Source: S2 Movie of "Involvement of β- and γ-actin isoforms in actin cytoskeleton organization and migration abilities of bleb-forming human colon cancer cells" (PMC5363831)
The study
The authors use isoform-specific antibodies and fluorescently tagged β- and γ-actin in LS174T human colon adenocarcinoma cells, which are rounded and move using blebs (rounded membrane protrusions), to ask what each actin isoform does in blebs and in cell migration.

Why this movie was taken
It is the live-imaging part of the work, one of a pair (the other movie shows β-actin). LS174T cells were transiently transfected with γ-actin carrying the green fluorescent protein AcGFP at its N-terminus. The single grey channel shows AcGFP-γ-actin; brighter means more tagged protein. There is one panel, filmed at 37°C by widefield fluorescence with a 100x oil objective. Images were taken every 20 s; scale bar 5 µm. No clock is printed. The caption says the movie covers 2 min 20 s and the methods say 20 min of imaging; neither fits 38 frames at 20 s (about 12 min), so the total time is unsure.

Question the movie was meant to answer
Where is γ-actin in a living bleb-forming cell, and does its distribution change over time as the cell surface changes shape?

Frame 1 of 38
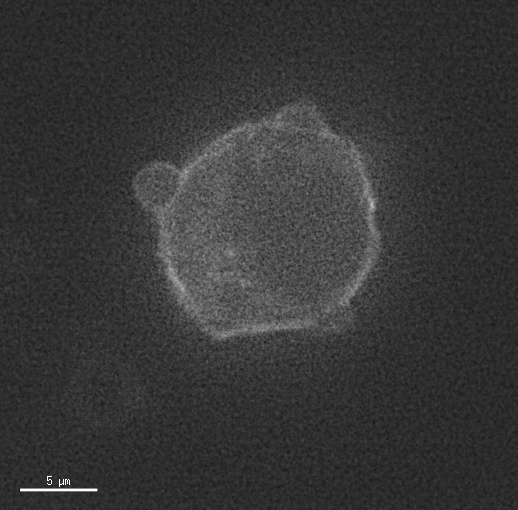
This rounded LS174T colon carcinoma cell, about 14 µm across, is held in shape by its cortex, a thin actomyosin mesh tied to the plasma membrane. In blebbing cells generally, myosin II tension pressurises the cytoplasm. Where the cortex tears or the membrane detaches, fluid pushes out a bleb that at first largely lacks filaments; actin then reassembles under the bleb membrane and myosin pulls it back, usually within a minute or two. AcGFP-γ-actin reports both filaments and soluble monomer, so the experiment asks whether this isoform joins that cycle or stays in the cell-body cortex.

At the start, γ-actin is concentrated in a nearly continuous cortical rim, uneven in strength, over a diffuse cytoplasmic pool with a few faint internal spots. The cell already carries a round bleb about 3 µm wide. Its lumen holds diffuse γ-actin and its edge only a weak rim, while the brighter cortex still runs across its base, as expected if membrane lifted off an existing cortex. Lower, fainter bulges lie outside the rim at two other sites. The weak bleb rim could be early cortex reassembly, or simply cytoplasmic monomer seen edge-on; one frame cannot tell whether this bleb is growing or retracting.

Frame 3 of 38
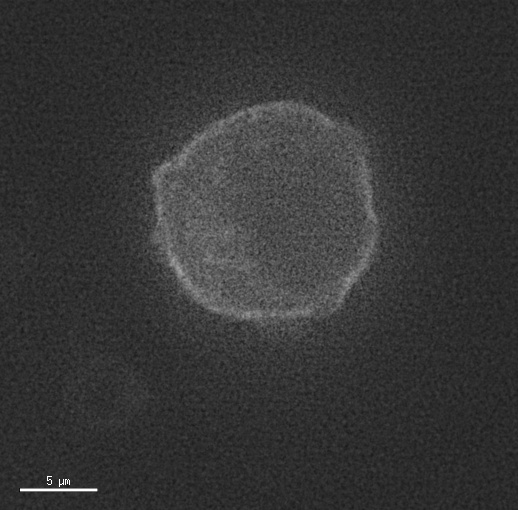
The cell is pulling its large bleb back in while γ-actin joins the new cortex at the bleb's edge. Over about 40 s the bleb shrinks from a 3 µm sphere to a blunt corner, mostly in the second 20 s step. Its γ-actin rim grows more distinct as the older cortex across its base fades, leaving the bleb's own edge as the continuous cell boundary. This favours cortex reassembly over edge-on monomer as the reading of the weak rim in frame 1, and shows the bleb was near or past full size then. Myosin II probably supplies the contraction, though it is not labelled.

The bulge at the top follows the same sequence: γ-actin now outlines its outer edge and the inner cortical line is lost, probably by disassembly or merging. The sharp corner on the lower side has also rounded off. Cortex and cell interior together move about 1 µm upward, away from that corner, while nearby debris stays put. Perhaps the corner marked a weak hold on the surroundings that let go, but no adhesion is labelled.

Meanwhile a small, faint bulge appears on the flank just below the retracted bleb, outside the bright cortex, perhaps a new bleb starting.

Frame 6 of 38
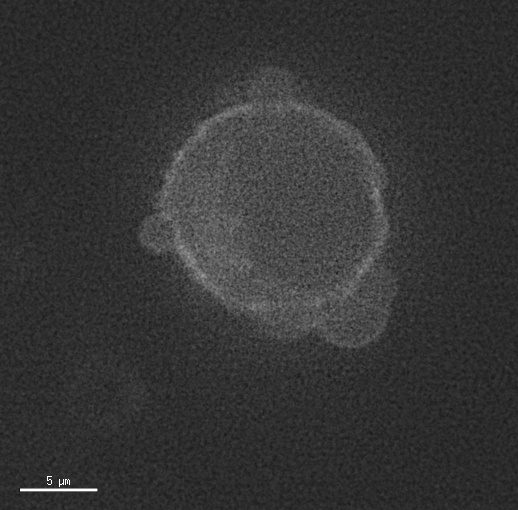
The cell has finished retracting its old bleb and is now pushing out several new ones, each starting as membrane filled with cytoplasm outside a cortex that still holds some γ-actin. The faint flank bulge was indeed a new bleb: it swelled to nearly 3 µm within 20 s, held that size for another 20 s, and has just begun to shrink. A much larger, two-lobed bleb, about 6 µm along the cortex and 3 µm deep, formed on the lower side mostly in the last 20 s, beside a broader bulge, while a fainter one rose at the top, partly out of focus.

These blebs hold diffuse γ-actin, probably largely soluble protein carried in with cytosol, and have only weak edges. Under the large bleb a bright cortex persists along part of the base, favouring membrane detachment there. The flank bleb's base keeps γ-actin on its lower half but is weak or interrupted above, and under the broader bulge the cortex has become patchy, so local tearing or disassembly is also possible at both sites. Contraction that restored the smooth cortex where the old bleb was may have helped drive fluid to weaker sites, but pressure is not measured.

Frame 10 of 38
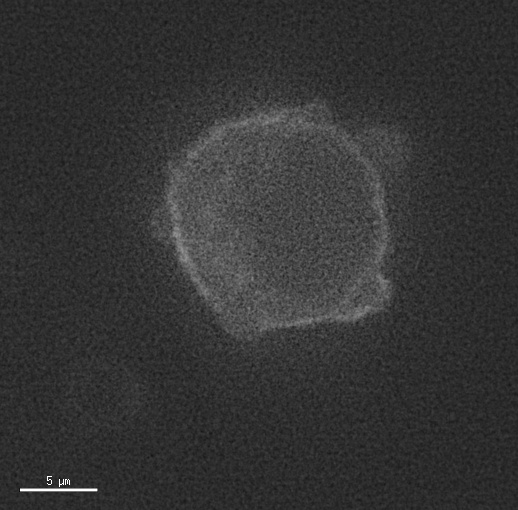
The cell is retracting its lower blebs, and γ-actin builds up at their membrane before most of the shrinkage. The large two-lobed bleb stays near full size for 20–40 s while its weak edge becomes a distinct rim, then collapses over the last 40 s to a small bright corner. Part of the old cortex still crosses its base until the final 20 s, so old and new cortex coexist. This order fits filament assembly first, then contraction, probably by myosin II.

The broader bulge beside it gains an even stronger γ-actin edge within 20–40 s, while the patchy old cortex beneath it disappears. That new edge flattens into a taut line about 1 µm outside the former cortex. The opposite cortex and the cell interior then move about 0.9 µm the same way, and by now the line matches the cell's usual radius. The cell seems to have set a new boundary first and moved its body up to it, though rolling could contribute.

The flank bleb retracted mostly within the first 20 s, leaving a corner that then smoothed, and the top bleb sank into low bumps. Blebbing continues elsewhere: faint bulges with little rim appear near that flank and on the opposite upper side, outside a persistent γ-actin cortex, as expected for membrane detachment.

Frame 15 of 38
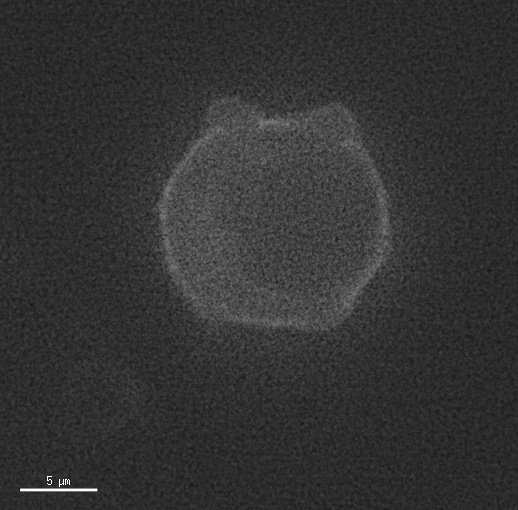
The cell has moved its blebbing to the top, where two new blebs form in turn. At the lower corner it is dismantling the γ-actin left by the old bleb: the corner flattens within 20 s into a bright cortical patch that about 20 s later is nearly twice as bright as the rest of the rim, then fades to about 1.3 times the rim while the contour stays smooth. Because it fades relative to the rest of the cortex, bleaching alone cannot explain it; compaction during contraction followed by filament turnover or spreading fits better.

One top bleb reaches about 3 µm within a 20 s step. Its neighbour rises about 20–40 s later. Both first sit outside a γ-actin cortex, again favouring membrane detachment, but that base cortex then weakens and is lost, leaving a short bright bridge between them. By now both outlines have become blunter and more angular with weak edges, perhaps early cortex assembly before retraction. The faint flank and upper-side bulges seen earlier have gone without gaining a clear γ-actin rim, though the upper one was out of focus.

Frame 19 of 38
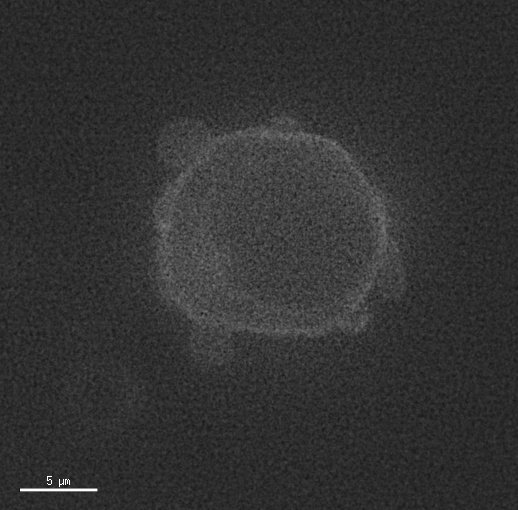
The cell has pulled in its paired top blebs and now blebs from several sites around its edge. The blunt outlines were indeed early retraction: one bleb merges into a smooth, γ-actin-lined contour within about 20–40 s, and the other is gone by about 60 s. Between them, a bleb only 1–2 µm wide rises outside the bright cortical bridge, gains a faint edge and starts to sink, while γ-actin persists beneath it. Detachment above a surviving cortex fits better than a tear there. As the top blebs go in, cortex and interior shift about 1 µm toward the lower side.

A small bleb also forms at the lower corner, beside the end of the old γ-actin patch, where the rim had been about a fifth weaker than average for over a minute. A thinner cortex may have made that spot easier to breach. The bleb is already shrinking, with a more distinct edge. The flank bulges more slowly, over about 40 s. In the last 20 s, blebs of nearly 3 µm swell at the upper and lower sides opposite the flank, filled with diffuse γ-actin but almost rimless, consistent with cytosol arriving before cortex assembly. Continued dimming could hide weak rims.

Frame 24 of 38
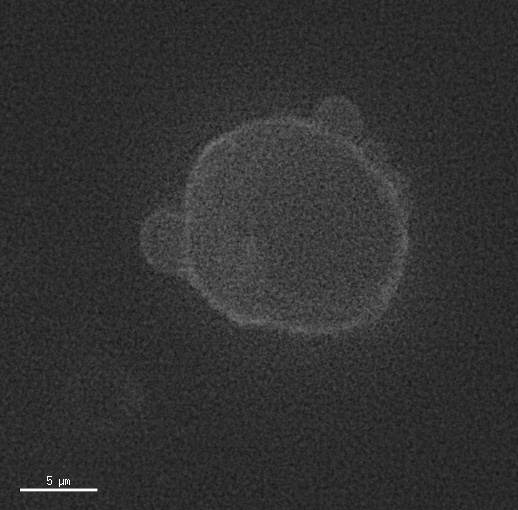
The cell completes another round of bleb retraction and starts new blebs elsewhere, with γ-actin again marking the bleb edge before the main contraction. The two blebs opposite the flank swell to 4–5 µm wide in the first 20 s. The upper one then holds near full size for about 40 s while its edge brightens from about 1.2 to 1.6 times the cytoplasm, and collapses over the last 40 s into a smooth, bright cortical corner. Its base cortex fades gradually, so old and new cortex coexist for a while. The lower one shrinks earlier and more steadily, and the flank and lower-corner blebs also retract.

As the upper bleb collapses, a new bleb emerges just below it and another at the top, each reaching 3–4 µm over a γ-actin-bearing base. Fluid returned by retracting blebs may raise pressure and feed new ones, as modelling suggests (PMC4632591), but here the link is only one of timing.

The cell body also moves about 1.5 µm toward the flank, mostly in the last 40 s as the opposite bleb collapses, while nearby debris stays put. Both sides of the cortex and the interior move together, so shape change alone does not explain it. Rolling remains possible, and sustained migration is not shown.

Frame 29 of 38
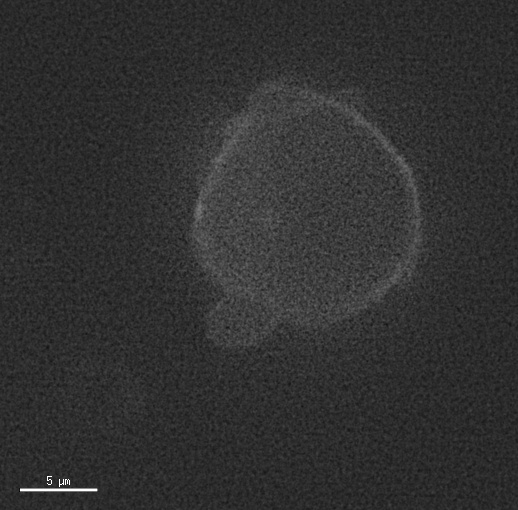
The cell finishes another round of retraction and moves its largest bleb to the lower side. The bleb opposite the flank stays near 3 µm for about 20 s while the cortex across its base weakens and its edge brightens from about 1.3 to 1.7 times the cytoplasm. That edge then becomes the continuous boundary as the bleb shrinks to a blunt corner over the next 40 s. The corner rounds into a smooth contour with a bright γ-actin patch, repeating the rim-first, then contraction and compaction sequence. The top bleb merges into the cortex in about 40 s.

A bleb under 2 µm wide appears near the lower flank and is gone within 40 s. A lower bleb swells to 4–5 µm in the last 40 s, filled with diffuse γ-actin but almost rimless. The cortex at its base is faint, so detachment and local tearing cannot be separated here.

The cell body keeps moving: both side walls shift about 1 µm toward the flank, and the interior moves up to 2 µm toward the flank and top. The top boundary advances by about 2 µm, partly as a new, broad, weak-edged bulge beside the merged bleb, while the lower edge barely moves. The cell is therefore both shifting and lengthening; rolling is also possible.

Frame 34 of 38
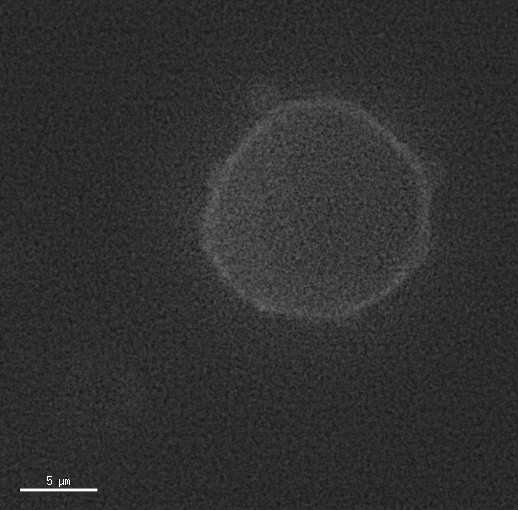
The cell retracts its large lower bleb completely, and γ-actin again takes over the bleb's edge as the old base cortex is lost. The bleb holds near full size for about 20 s, then shrinks over the next 40 s while its weak edge becomes more distinct and the faint line across its base disappears. What remains is a blunt corner that compacts into a small γ-actin-rich point, then flattens into a nearly smooth contour by 100 s. This fits filament assembly followed by contraction, probably by myosin II.

The top corner and a small neighbouring bulge are also absorbed, leaving the cell rounder. The top boundary settles about 1 µm inward, so much of the outward movement I described there was temporary.

In the last 20–40 s, a faint bleb about 2 µm wide rises at the upper side, with lower bulges on the upper flank and opposite it. γ-actin cortex persists beneath them, favouring membrane detachment, although dimming could hide thin rims.

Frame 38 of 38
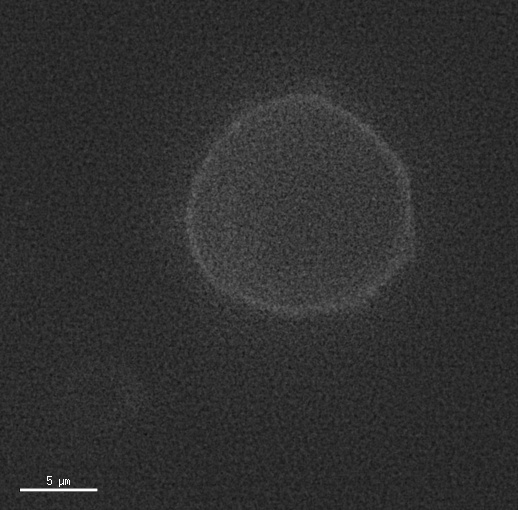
The cell keeps blebbing to the end, but now only with small, shallow blebs. The upper-side bleb lingers for about 20 s, then sinks back. A new one about 2 µm wide appears at the top within a 20 s step and shrinks to a faint trace over the next 40 s. Neither gains a clear γ-actin rim, and the cortex beneath them stays continuous, so brief membrane detachment fits best, though dimming and poor focus could hide thin filament layers. A low bulge on the lower side forms over about 40 s and then blends into a blunt, γ-actin-edged contour, perhaps as new cortex assembles.

The cell body moves back about 1.3 µm away from that bulge, half of it in the last 20 s, while debris stays put. This undoes part of its earlier shift: the centre was once about 3.5 µm from its start and ends about 2.3 µm away. Such wandering fits rolling or weak attachment better than steady migration.

Over the whole movie, γ-actin persists in the cell-body cortex and also joins the rims of the larger blebs before or during retraction. Its distribution therefore changes with the surface, while the overall fading is probably mostly bleaching.

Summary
The LS174T cell keeps a γ-actin-bearing cortex around its body while blebs repeatedly form and retract. Times assume 20 s per frame. In general, myosin-driven pressure pushes cytosol out where membrane detaches or cortex tears, then actin reassembles and contracts (PMC9337749, PMC4632591); myosin and pressure were not measured here. At 0–40 s a 3 µm bleb retracts as its γ-actin rim sharpens. By 100 s new blebs swell, the largest two-lobed and about 6 µm along the cortex, filled with diffuse γ-actin but weakly rimmed. By 180 s it has gained a rim and collapsed to a bright corner. Blebbing then moves to the top (about 280 s), to several sites (360 s), and through further rounds to a 4–5 µm lower bleb (560 s), which retracts by about 660 s. Only small blebs follow, leaving a nearly round cell at 740 s. Cortex and interior wander together, at most about 3.5 µm from the start and 2.3 µm away at the end, while debris stays put; directed migration is not demonstrated. The signal falls by about half, probably mainly from bleaching.

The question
The movie answers the question partly. γ-actin lies in the cell-body cortex, in a diffuse cytoplasmic pool and inside blebs. Its distribution changes: fresh large blebs hold diffuse signal with weak edges (frames 6, 19, 29), while their rims become more distinct before or during retraction (frames 1–3, 6–10, 19–24, 24–27, 29–34) as the cortex across the base fades. In the two clearest blebs the edge rises from 1.2–1.3 to 1.6–1.7 times the cytoplasm while size barely changes (frames 20–22, 24–25), which uniform bleaching would not produce. The base cortex often persists at least partly at first (frames 1, 6), favouring membrane detachment. Small late blebs show no clear rim (frames 34–38). The companion β-actin movie also shows a bright cortex and a thin-rimmed bleb merging into it, so nothing here marks this behaviour as special to γ-actin. One cell, dimming, widefield blur and 20 s sampling limit the answer. Without a membrane marker or β-actin in the same cell, the movie cannot establish γ-specific behaviour or separate filaments from soluble protein.

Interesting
1. The cell built a taut γ-actin boundary about 1 µm outside its old cortex in one lower bulge, and its interior and opposite cortex then moved about 0.9 µm the same way (frames 6–10). A bleb with a new cortex might thus help shift the cell body. Confidence is moderate for the sequence, low for cause, since the body also wanders at other times and could roll; 3D imaging with a membrane marker and fixed surface beads would test it.

2. Several small or faint blebs disappeared without a clear γ-actin rim (frames 10–15, 34–38), unlike the large ones. Membrane may reattach to the surviving cortex without a full new one forming. Confidence is low because dimming and defocus could hide thin rims; fast TIRF or confocal imaging with membrane and ezrin markers would help.

3. A retracted bleb left a γ-actin patch nearly twice as bright as the rim, which faded toward the rim average, and a later small bleb arose beside it, next to cortex about a fifth weaker than average (frames 10–17). Gathering of γ-actin into the patch might leave thin cortex next to it. Confidence is moderate for the sequence, low for cause; mapping bleb sites against rim intensity across many cells, with FRAP and local laser ablation, would test it.

